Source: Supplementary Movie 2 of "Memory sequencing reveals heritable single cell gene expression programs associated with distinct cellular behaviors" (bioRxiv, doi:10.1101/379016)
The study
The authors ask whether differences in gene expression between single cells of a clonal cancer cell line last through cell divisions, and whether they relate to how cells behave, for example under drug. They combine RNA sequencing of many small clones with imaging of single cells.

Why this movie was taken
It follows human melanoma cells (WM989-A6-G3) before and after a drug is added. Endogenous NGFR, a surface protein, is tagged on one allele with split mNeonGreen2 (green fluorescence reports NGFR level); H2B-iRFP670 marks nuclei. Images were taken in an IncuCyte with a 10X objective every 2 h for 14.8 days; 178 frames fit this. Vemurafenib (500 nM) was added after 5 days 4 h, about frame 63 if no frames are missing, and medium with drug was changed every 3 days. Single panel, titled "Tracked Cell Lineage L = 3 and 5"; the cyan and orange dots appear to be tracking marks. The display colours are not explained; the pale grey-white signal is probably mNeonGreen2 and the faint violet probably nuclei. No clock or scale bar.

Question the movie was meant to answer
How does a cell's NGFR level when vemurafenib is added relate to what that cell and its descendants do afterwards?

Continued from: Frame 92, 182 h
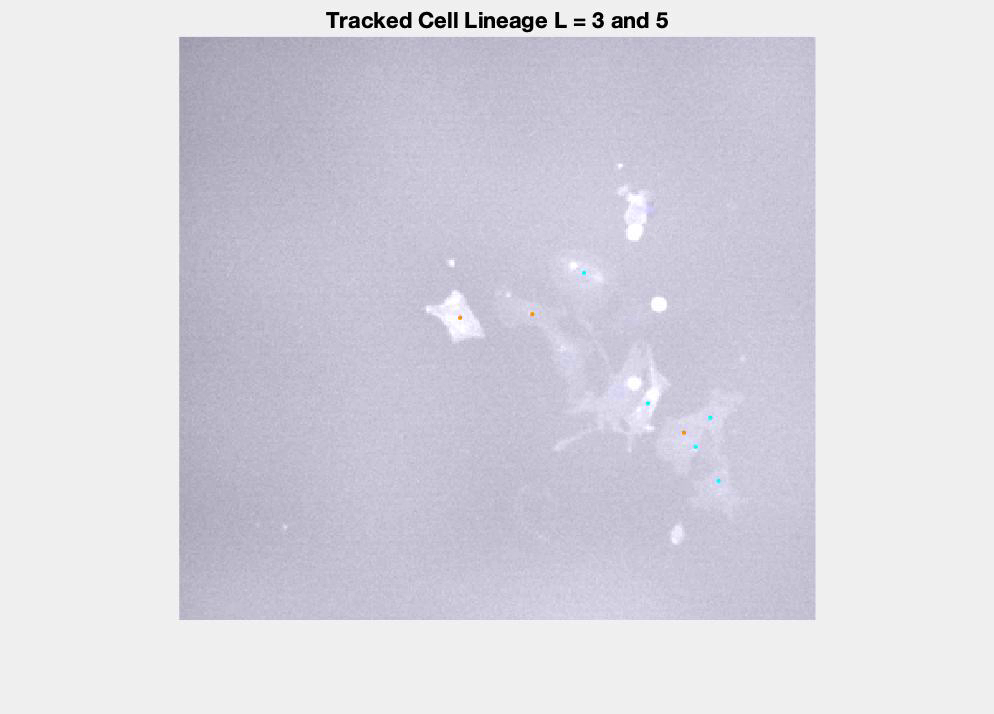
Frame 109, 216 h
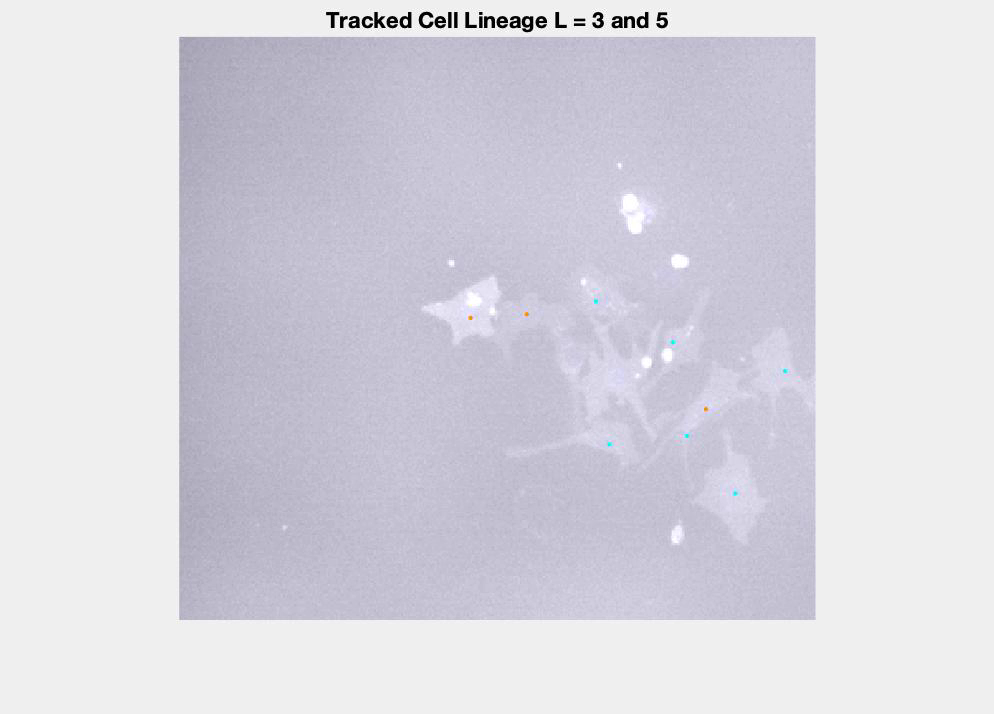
The surviving cells are shifting toward a slow-cycling, spread, exploratory state under vemurafenib. One more division probably comes at 184 to 186 h: the narrow central cell carries two marks at 184 h and becomes two separate, spreading cells at 186 h, although no ball was sampled. After that no tracked cell clearly divides. The sisters born by 176 h go about 40 h without dividing, longer than the 30 to 38 h of several pre-drug cycles, which fits slowed cycling or G1 arrest.

The outer cells migrate apart and become large, star-shaped cells with long processes. The lowest becomes both broader and brighter, and its summed mNeonGreen2 at least doubles, while a central relative stays level. Thinning cannot explain that; it is probably accumulating NGFR, as vemurafenib induces in some other melanoma lines [PMC5248573], although recovery after division would also fit. The smaller lineage's angular cell dims as it spreads but stays far brighter than its flat neighbour, so their NGFR difference outlasts its rounding.

The uppermost cell reappears by 186 h as a pale, spread body with a faint nucleus, while bright round bodies shift on and around it, so it probably survives beneath dead or loose material. The pale tracked cell below it balls up at 206 h, is lobed at 208 h and has respread by 216 h under one mark, a reversible retraction or an unfinished mitosis.

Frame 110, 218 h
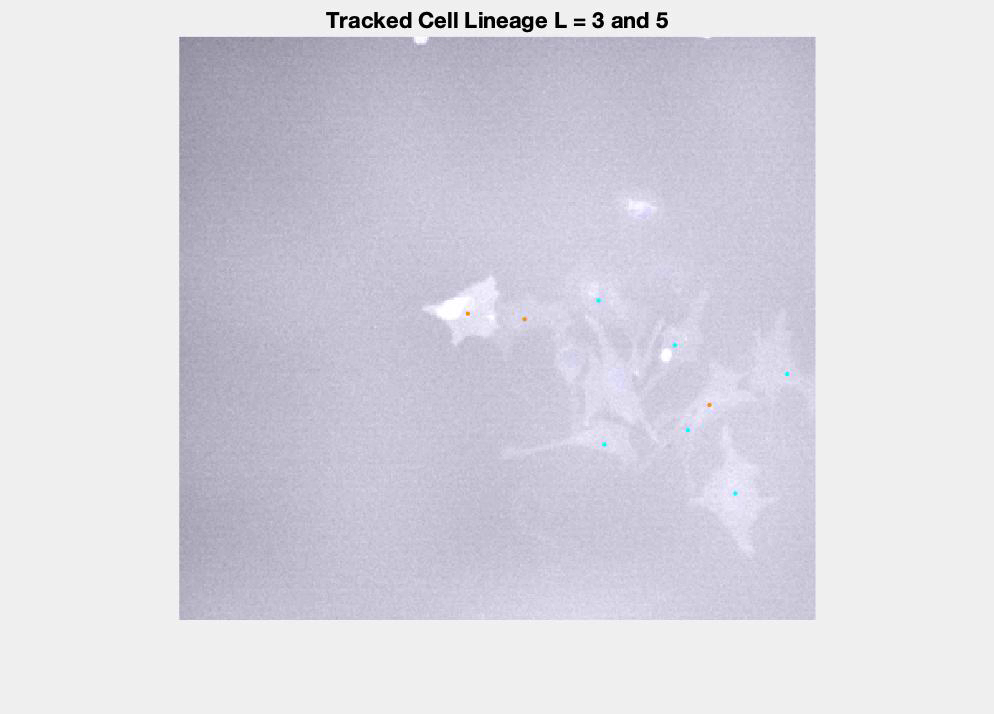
The culture has probably just had its medium exchanged, and this time the tracked cells hold on. Within 2 h, several bright, rounded bodies disappear from separate places, while every marked cell stays attached with its long processes. At 148 h many cells contracted; now they show only modest reshaping, so their adhesion looks firmer, though gentler handling could also explain this.

The 70 h gap from the earlier disturbance is close to the three-day drug renewal. It strengthens the case that vemurafenib began near 146 h, since a 124 h start predicts renewal near 196 h, when nothing similar is seen.

The uppermost cell's large lobes are gone, leaving a smaller body with apparent H2B signal. This supports dead cells or debris having lain on an attached cell.

On the smaller lineage's NGFR-high cell, separate bright lumps become one larger smooth body; displaced debris, an overlying cell or local rounding could explain this. Its flat neighbour stays dim, so their NGFR contrast persists.

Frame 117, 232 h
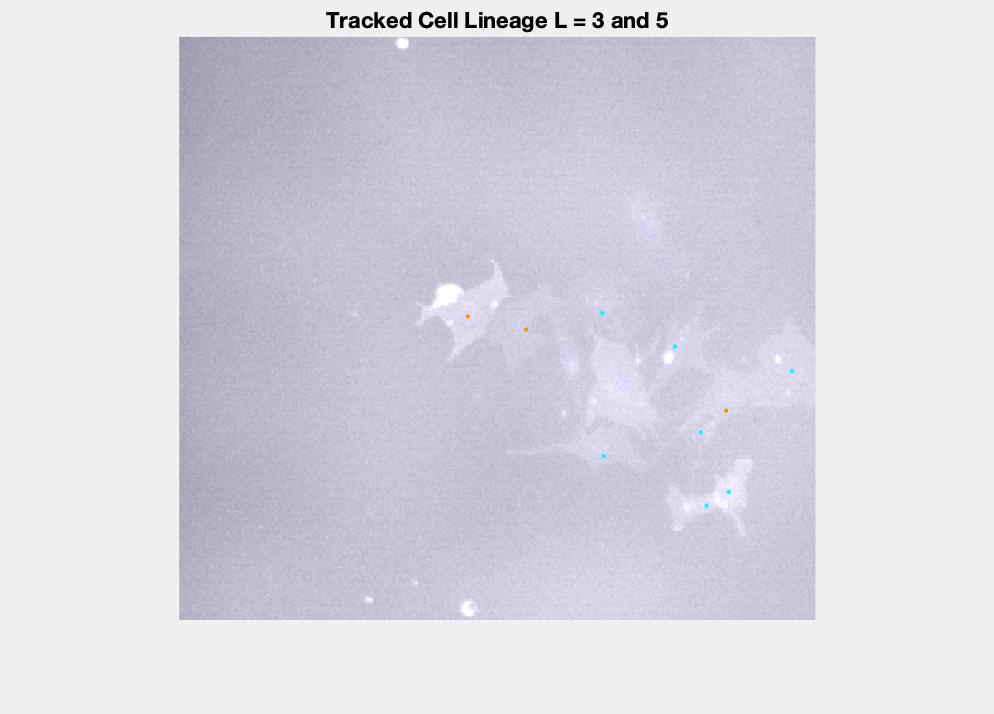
The lowest cell of the larger lineage divides despite vemurafenib, about 106 h after the calculated drug addition, or about 84 h if drug arrived near 146 h. It trades its star-shaped arms for a spindle by 228 h, is a bright ball with two marks at 230 h, and by 232 h is two daughters with new processes, still touching. It is the lower of the sisters born by 176 h, followed without a break, so its cycle took about 54 h. G1 arrest therefore fails for it and slowed cycling fits better. In COLO858 melanoma cells, those that adapt to vemurafenib divide about every 65 h [PMC5248573], so such a slow cycle has precedent. Its earlier NGFR gain did not prevent division; the daughters' brightness still partly reflects incomplete flattening.

No other tracked cell clearly divides. The large central and far outer cells broaden, fitting continued spreading without mitosis.

The uppermost cell flattens and dims around a visible nucleus, so it is probably alive. On the smaller lineage's NGFR-high cell, the bright body moves to the margin and rounds up, favouring an overlying cell or debris, while the cell beneath stays brighter than its flat neighbour.

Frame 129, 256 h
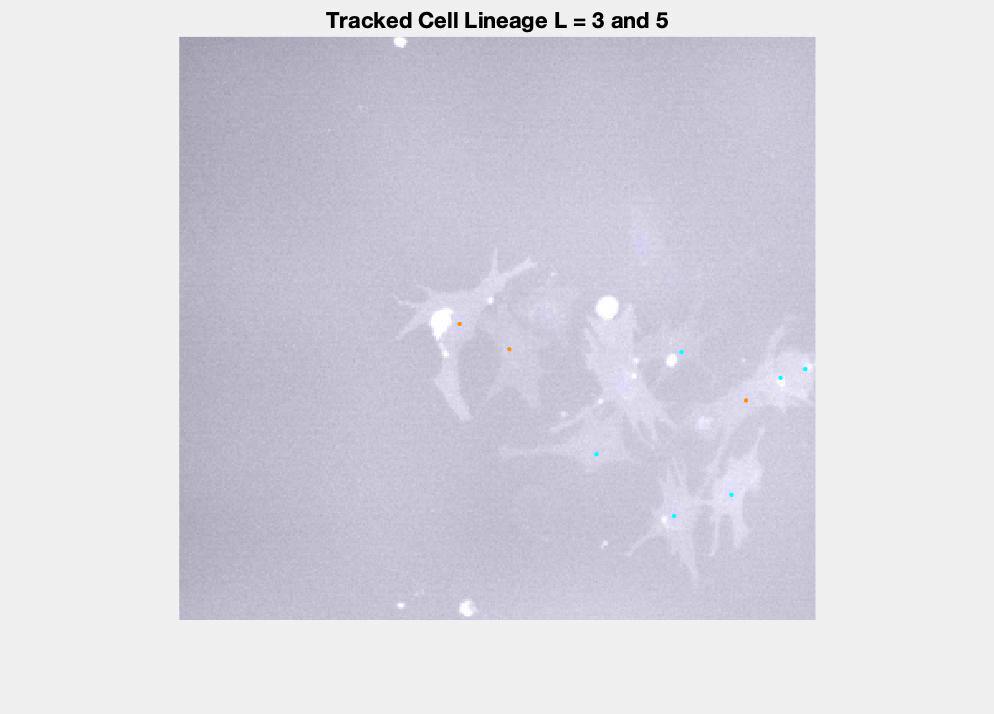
Vemurafenib still leaves the larger lineage with a few dividing cells: its far outer cell divides about 120 h after the calculated drug addition (roughly 98 h if drug arrived near 146 h). That cell is broad at 242 h, a bright ball at 244 h and respreading with two marks at 246 h. It is the other sister born by 176 h, so its cycle took about 68 to 70 h against about 54 h for the lowest one; both are slow, but sisters do not keep the same pace. The smaller lineage has still shown no division since 74 h, although three cells are too few to prove a difference in tolerance.

The pale tracked cell above the central group also balls up by 244 h, but it stays spherical for 12 h and loses its mark. Death or detachment is likely, but an earlier sphere did respread after about 8 h. Its intense brightness reflects rounding, perhaps with death-related autofluorescence, so it does not show that NGFR rose.

The newest sisters separate into dimmer, many-armed cells as they flatten. The smaller lineage's NGFR-high cell extends long processes and stays brighter than its flat relative, so their difference persists well into treatment without an obvious difference in survival so far.

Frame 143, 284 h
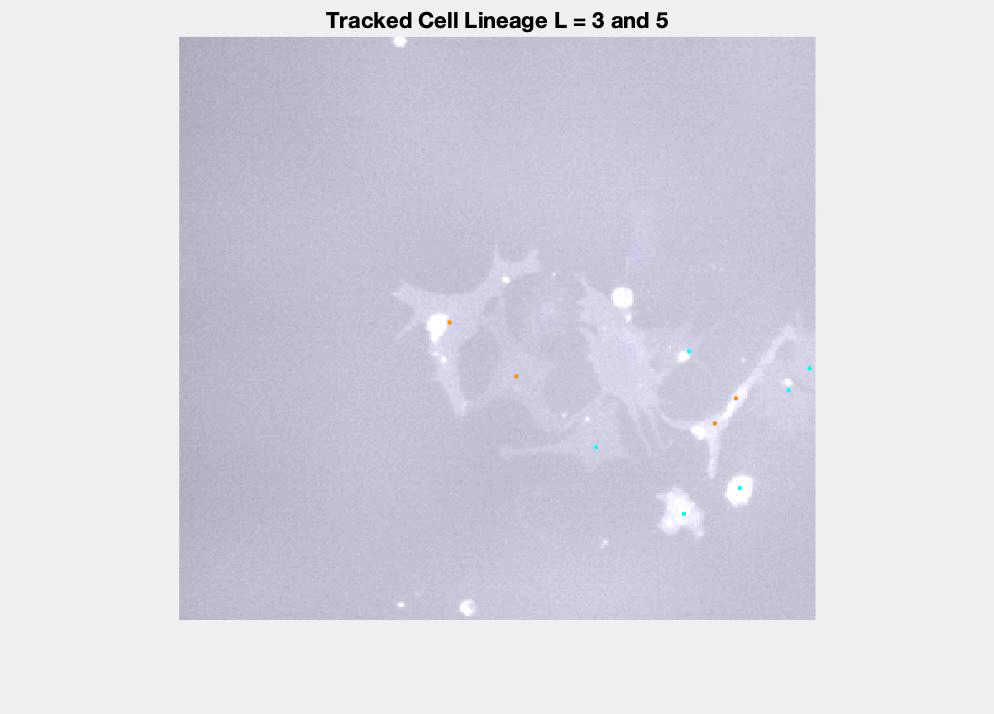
Division under vemurafenib is not confined to the larger lineage. The smaller lineage's outlying cell rounds up on long retraction fibres at 280 h, and by 282 h two marked daughters stretch along a thin, branched strand. This is about 156 to 158 h after the calculated drug addition, or roughly 134 to 136 h if drug arrived near 146 h. It is also the first division seen in that lineage since 74 h, so a cell that had been quiet for about 200 h, starting before drug, was not permanently arrested.

The sisters born by 230 h also re-enter mitosis or approach it nearly together. One is a ball at 278 h and has two marks at 280 h; its sister is a ball by 282 h. A cycle of about 50 h, close to their mother's 54 h, would fit inherited slow cycling, though their aunt took about 70 h. The first is lobed with one mark at 284 h, so touching daughters, failed cytokinesis or blebbing remain possible. Neighbours stay flat, arguing against a culture-wide shock.

The NGFR-high cell and its dim relative show no division and keep their contrast. The sphere near the central group has not respread in 40 h, strengthening death or detachment.

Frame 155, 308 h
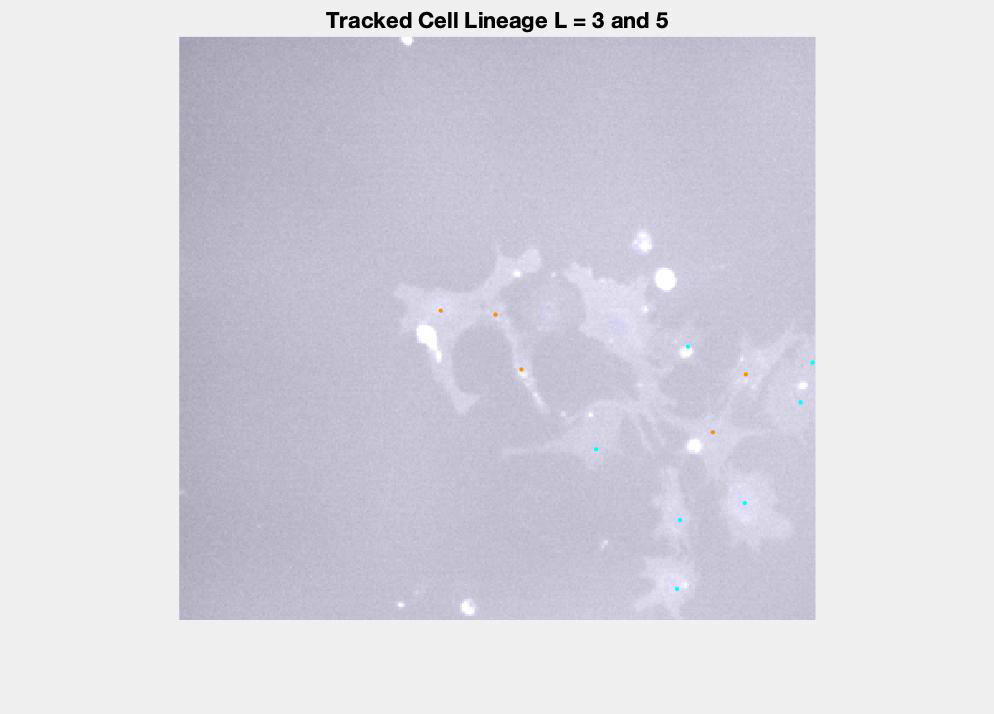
Vemurafenib still does not stop the smaller lineage: its long-flat, NGFR-dim cell contracts at 296 h, is a bright rounded body on thin processes at 298 h, stretches into a narrow strand at 300 h and carries two marks by 304 h, so it probably divided. Its NGFR-high relative still spreads without dividing. In this one pair the dimmer cell cycles first under drug, but the larger lineage's divisions argue against a simple rule. The bright mNeonGreen2 of the ball and strand probably reflects thickness, and it pales again as the strand flattens.

In the larger lineage, the lobed cell of 284 h shows two marks from 288 h and separates into two spread daughters by 300 to 304 h, ruling out failed cytokinesis or death. Its sister flattens back into one broad cell with one mark; transient retraction or a failed division would fit, so the two did not divide together. The smaller lineage's newborn outlying sisters also spread.

The uppermost pale cell abruptly compacts into a lobed body by 302 h and stays so, suggesting blebbing or retraction, though overlying material is possible. The nearby sphere shifts without respreading, supporting detachment.

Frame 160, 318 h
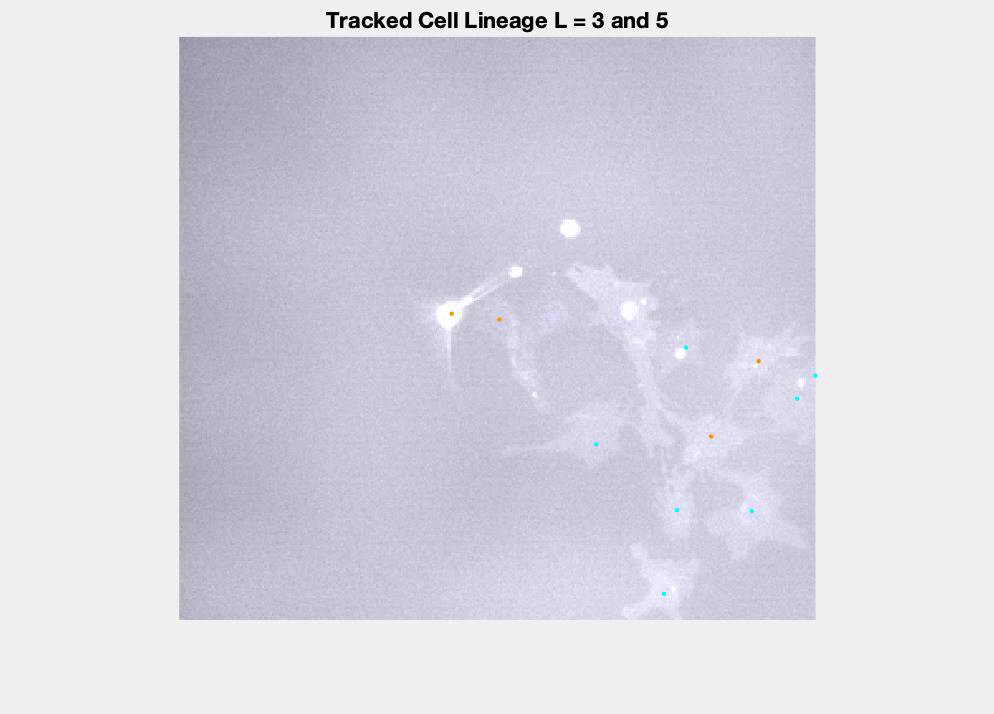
The culture is disturbed again between 316 and 318 h, probably by a medium exchange, after 8 h with little change. Loose round bodies vanish from several places, others appear elsewhere, including over the large central cell, and background shading shifts. The uppermost lobed body and its neighbouring sphere leave their sites, which fits detached or overlying material. About 100 h after the 218 h disturbance, this misses a strict 72 h schedule, so an exchange may have passed unnoticed or been delayed.

Most cells stay spread, but the smaller lineage's NGFR-high cell collapses within 2 h into a bright body anchored by long retraction fibres. The timing favours shock-induced contraction, although mitotic rounding remains possible; without two daughters, it is not yet a division. Its intense mNeonGreen2 largely reflects thickness, perhaps plus the adjacent bright body.

Its dim relative's two marks appear intermittently while the strand thins and pales. The rounding at 298 h still supports division, but no boundary between daughters is resolved; missing marks do not show death.

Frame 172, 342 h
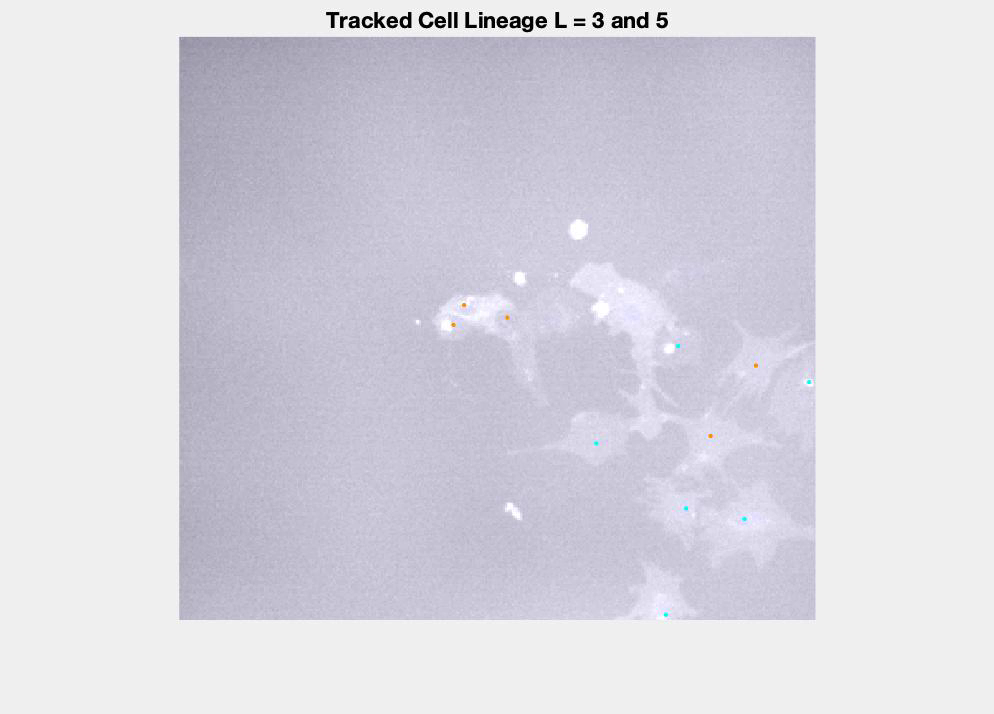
The smaller lineage's NGFR-high cell has probably divided under vemurafenib, so high NGFR does not mark permanent arrest. The body that had contracted onto retraction fibres by 318 h carries two marks by 322 h, about 196 to 198 h after the calculated drug addition, or roughly 174 to 176 h if drug arrived near 146 h. This corrects my preference for shock-induced contraction and removes the contrast with its dimmer relative: high NGFR here goes with delayed rather than absent division.

The presumed daughters stay compact and joined until 334 h, then spread toward the dim relative from 338 h. One looks flattened by 342 h, while a bright ball remains beside the other mark. That is slow for respreading after mitosis, and no clear boundary separates them, so incomplete cytokinesis remains possible. Even the spread part outshines flat neighbours, suggesting NGFR is retained through division.

The other tracked cells stay flat without clear division. The large central cell withdraws its thin lower extension and broadens above, fitting continued migration.

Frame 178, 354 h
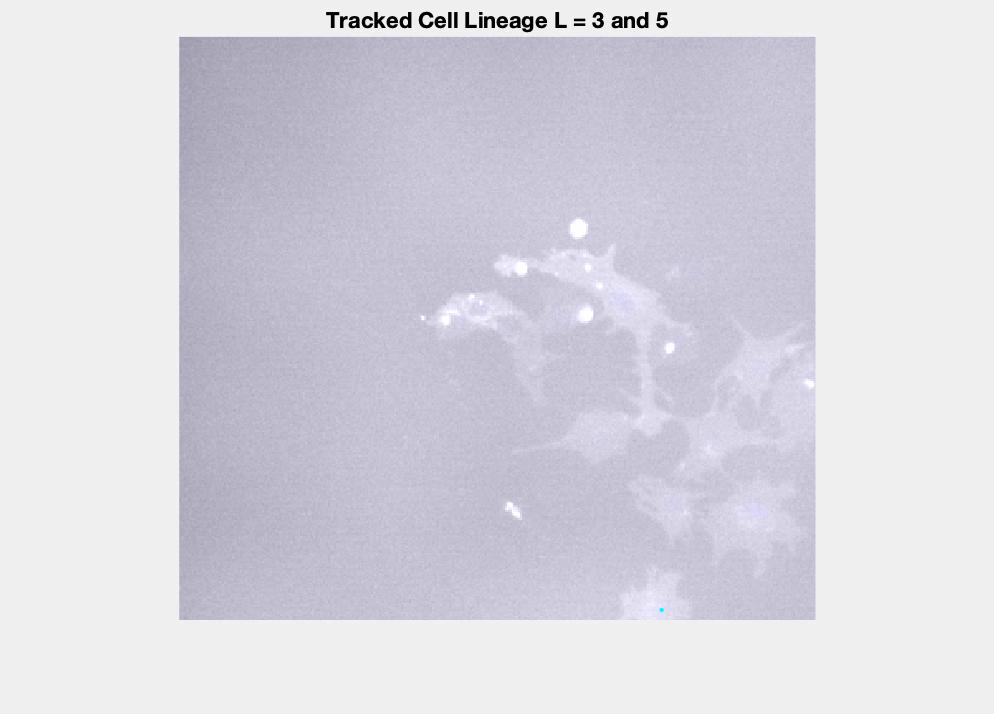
The survivors end the movie alive, spread and still exploring about 230 h after the calculated vemurafenib addition, or roughly 208 h if drug arrived near 146 h. No cell clearly divides in these 12 h, too short to show arrest given earlier cycles of about 50 to 70 h.

The large central cell remodels its upper lamella into a narrow, lobed arm by 350 h, which reaches a bright body by 354 h while its lower tail stays anchored. This one-sided protrusion probably reflects local actin assembly.

The NGFR-high pair thins further but remains brighter than its dim relative. Two separate marks persist to 352 h, yet no boundary is resolved, so incomplete cytokinesis stays possible. Two marks recur along the dim strand between 344 and 352 h, as expected if that cell divided.

Most marks vanish at 354 h although their cells remain, so tracking ended without death. Overall, NGFR differences persist through drug, but both states survive and probably divide; these few relatives cannot establish how NGFR predicts fate.

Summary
WM989 melanoma cells probably divide through BRAF–MEK–ERK signalling, which vemurafenib blocks, while mNeonGreen2 and H2B-iRFP670 follow NGFR and nuclei. Both founders began with no detectable NGFR, divided by 14 h and became NGFR-positive by 30 h, before drug. Their descendants divided again at 42–52 h, scattered and diverged in NGFR; two pale sisters born by 80 h carried only part of their mother's signal, as if it was shared out and not replaced. The smaller lineage showed no division from 74 to 280 h, a pause that began before drug. Vemurafenib was due at about 124 h but left no trace then. The handling-like disturbances at 148 and 218 h suggest it arrived near 146 h; a companion movie shows a similar first disturbance, round debris building up only after it, and the same 70 and 100 h gaps.

Several cells vanished or contracted at 148 h. Most survivors respread, and by 216 h many were large and many-armed. Division continued sparsely: the larger lineage divided at 174–176, probably 184–186, 228–230, 244–246 and from 278 h (daughters apart by 300–304 h), and the smaller at 280–282 h and probably 298–304 and 318–322 h. Some cells were lost, but spread cells of both lineages were last tracked alive, and by 354 h broad, NGFR-positive cells remained.

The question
Partly. Cells met the drug with unequal NGFR (112–148 h), and neither state gave a single fate. An NGFR-high relative in the larger lineage disappeared at 148 h, while paler relatives persisted, and some of that lineage divided by 176, 230 and 246 h. In the smaller lineage, a bright–dim contrast lasted from 182 h to 354 h; the dim cell probably divided at 298–304 h and the bright one by 322 h, with separation unresolved. NGFR level can therefore persist for days, but here it neither guarantees survival nor prevents division. One larger-lineage cell also at least doubled its total signal between 184 and 216 h and then divided, so the level at drug addition is not fixed. Few relatives, a possible track swap at 104 h, uncertain drug timing and no untreated control for these lineages prevent a firm answer.

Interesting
1. NGFR rose in both lineages at 16–30 h, without drug. This could be a shared inherited switch or a response to plating or low density. I am confident of the rise, not its cause. Sort NGFR-low cells, vary density and conditioned medium, and compare barcoded sisters with unrelated neighbours.

2. Cycles lengthened under drug: sisters born by 176 h divided after about 54 and 70 h, and a daughter of the first after about 50 h, against 30–38 h for several early cycles. In COLO858 melanoma cells, vemurafenib-adapted cells divide about every 65 h without detectable ERK reactivation [PMC5248573], so residual ERK need not be the cause. The smaller lineage's pause of about 200 h began before drug, so slowing may also predate treatment. I am confident of the sister timings, but cannot show inheritance from three cycles. Combine ERK and CDK2 reporters with complete lineage trees, with and without drug.

3. Rounding was often reversible: one sphere at 150 h had respread by 158 h. Clustered losses and contractions at 148 h, and displaced bodies at 218 and 318 h, suggest that medium exchange may remove weakly attached cells and mimic drug killing. Confidence is moderate. Compare mock exchanges with gentle perfusion, adding a caspase dye.

